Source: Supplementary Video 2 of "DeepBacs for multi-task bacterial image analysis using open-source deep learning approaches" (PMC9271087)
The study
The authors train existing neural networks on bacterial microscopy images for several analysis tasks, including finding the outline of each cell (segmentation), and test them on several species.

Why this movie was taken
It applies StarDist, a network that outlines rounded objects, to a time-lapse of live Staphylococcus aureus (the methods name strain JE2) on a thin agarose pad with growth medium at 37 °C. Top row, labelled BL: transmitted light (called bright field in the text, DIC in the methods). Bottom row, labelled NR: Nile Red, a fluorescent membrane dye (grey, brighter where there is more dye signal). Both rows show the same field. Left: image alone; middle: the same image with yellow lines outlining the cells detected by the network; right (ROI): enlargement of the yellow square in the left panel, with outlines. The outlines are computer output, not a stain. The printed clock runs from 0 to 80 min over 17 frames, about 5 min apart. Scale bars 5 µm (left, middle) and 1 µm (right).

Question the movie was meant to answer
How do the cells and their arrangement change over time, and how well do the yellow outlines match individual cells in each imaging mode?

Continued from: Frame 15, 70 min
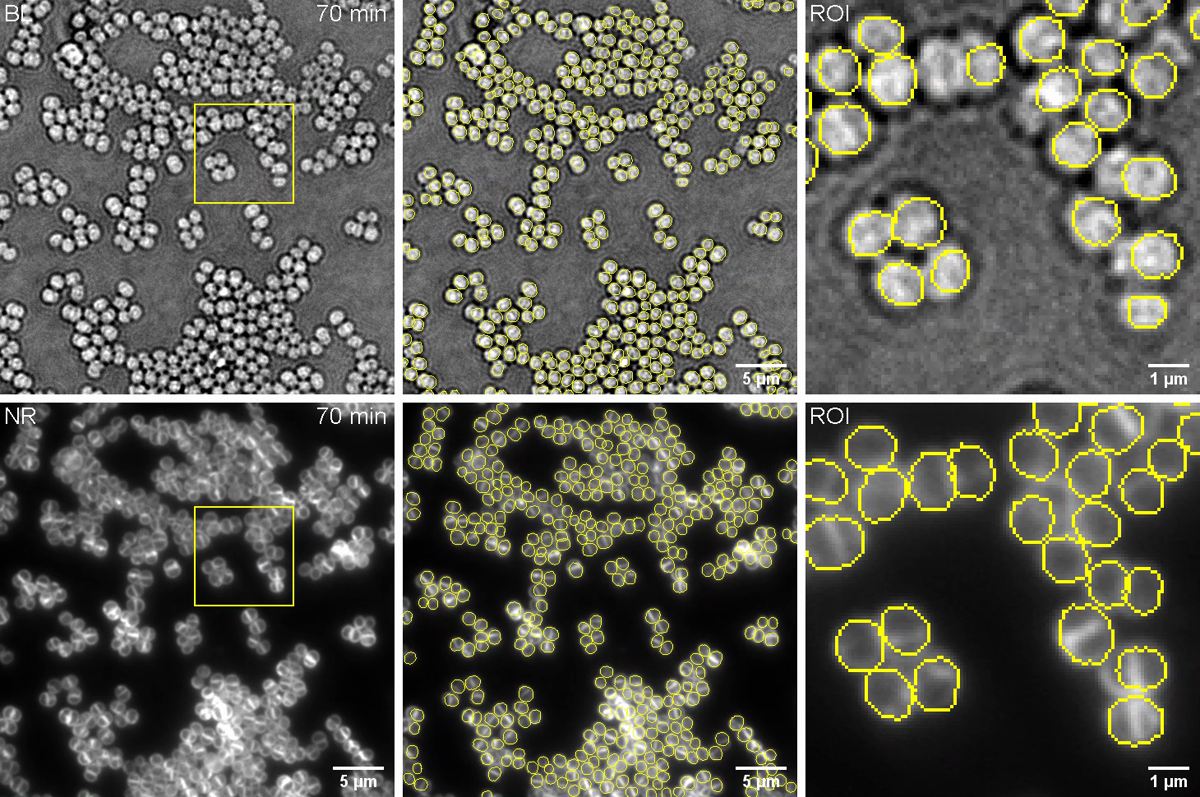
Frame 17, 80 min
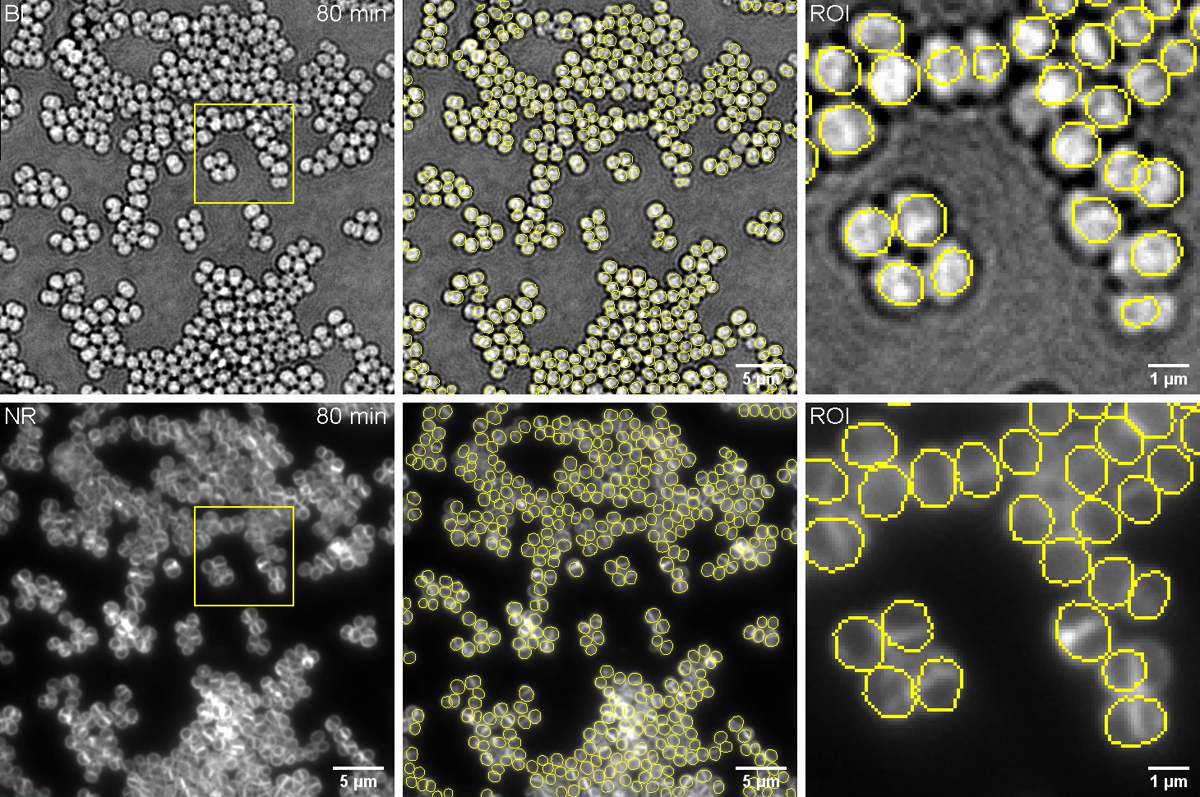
The cocci keep separating out of step, and early dividers now complete a second round. Outside the enlarged region, one daughter of the lone cell that split near 30 min has itself split since 75 min: its sharp Nile Red band is gone and transmitted light shows two small bodies. That is one generation of about 50 min; its sister keeps its band and is still joined.

A banded cell at the top of the right-hand cluster had probably split by 75 min: its bright septum faded and two overlapping outlines replaced one. In the lower-right pair, the upper cell's septal band has given way to two bodies, confirming its split. Its likely sister still has a band but has widened across it and looks two-lobed in transmitted light, so its wall is probably yielding or has just split. The lower cell below the cluster remains joined.

In the group of four, the band seen across one daughter is clearer and another daughter now has one too, probably new septa 20–30 min after separation, though focus and neighbours' membrane could contribute.

Transmitted light now finds the two daughters it had missed, but cuts into the two-lobed cell, which Nile Red encloses as one. It outlines both of the lone lineage's newest daughters, where Nile Red finds only one. In the lower-right and lower-left splits, each mode still outlines a different daughter.

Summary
*S. aureus* divides by growing membrane and wall inward across the coccus, then splitting the outer wall the daughters still share. Nile Red reports the septum as a band when it is seen edge-on. Some cocci had bands at 0 min, and more gained or strengthened them from 10 to 40 min, also relative to the rest of the cell as Nile Red signal rose overall. None in the enlarged region split then, but outside it two banded cells did, at about 30 and 35 min. In the enlarged region separation began between 40 and 50 min: the cluster's base cell split along its band, and the isolated pair's lower cell split without ever showing one. By 60 min that pair had become a compact group of four, and more cocci split by 80 min. Daughters stayed close, so clusters widened, filled gaps and partly merged. One lineage outside the region completed a generation: split near 30 min, new septa in both daughters by 50–55 min, and a second split in one daughter by 80 min. The clearest splits fell within single 5-min intervals, which fits millisecond wall failure in other work (PMC4999543), though its speed is not resolved here.

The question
Partly answered. Septa build up first, then cocci separate and clusters expand, faster in the second half. Approximate outline counts across the field rise from 308 to 331 to 433 in transmitted light, and from 275 to 318 to 445 in Nile Red, at 0, 40 and 80 min. These include detection errors, and some of the Nile Red gain is probably recovered detections as the dye brightened. Most cells have their own outline in both modes, but errors differ. Nile Red outlines fit whole cocci better and resolve the group of four at 60 min, but drop cells where membrane signal is blurred or dim, such as the central cluster cell from 5 to 20 min and several at 80 min. Transmitted-light outlines keep that central cell, but cut into bodies (40 and 60 min) and lag behind some splits. At 80 min each mode misses a different daughter in two pairs. Without manual outlines, accuracy cannot be ranked.

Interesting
1. Separation speeds up rather than starting at one time: splits occur outside the enlarged region from about 30 min, but most of the rise in outlines follows 40 min. In total outlines rise only about 1.4–1.6-fold in 80 min, although one lineage cycled in about 50 min. Recovery from transfer to the pad, or stress from dye or light, could delay many cells; imaging light slowed growth in similar work (PMC4557339). Moderately sure of the acceleration, not of its cause. Hand-count splits, varying pre-incubation, dye and exposure.

2. Likely sisters do not always share a division plane. Bands lined up in the lower-right pair and roughly in the filmed lone lineage, but in the isolated pair one septum was edge-on and the other probably flat to the pad. This fits published work: any plane perpendicular to the last can be used, and over 75% of JE2 sister pairs differ by more than 15° (PMC7427965). What biases some sisters toward alignment remains open; test with 3D imaging of FtsZ and DNA.

3. Visible band lifetime varied widely: 15–20 min in one cell, at least 55 min in another, with probable sisters splitting at different times. Wall splitting may be partly independent of septum closure, but tilt and focus also hide bands, so confidence is low. Pulse-label new wall in 3D, and compare mutants lacking wall hydrolases such as Atl or Sle1; loss of Sle1 is known to lengthen the stage before splitting (PMC4557339).

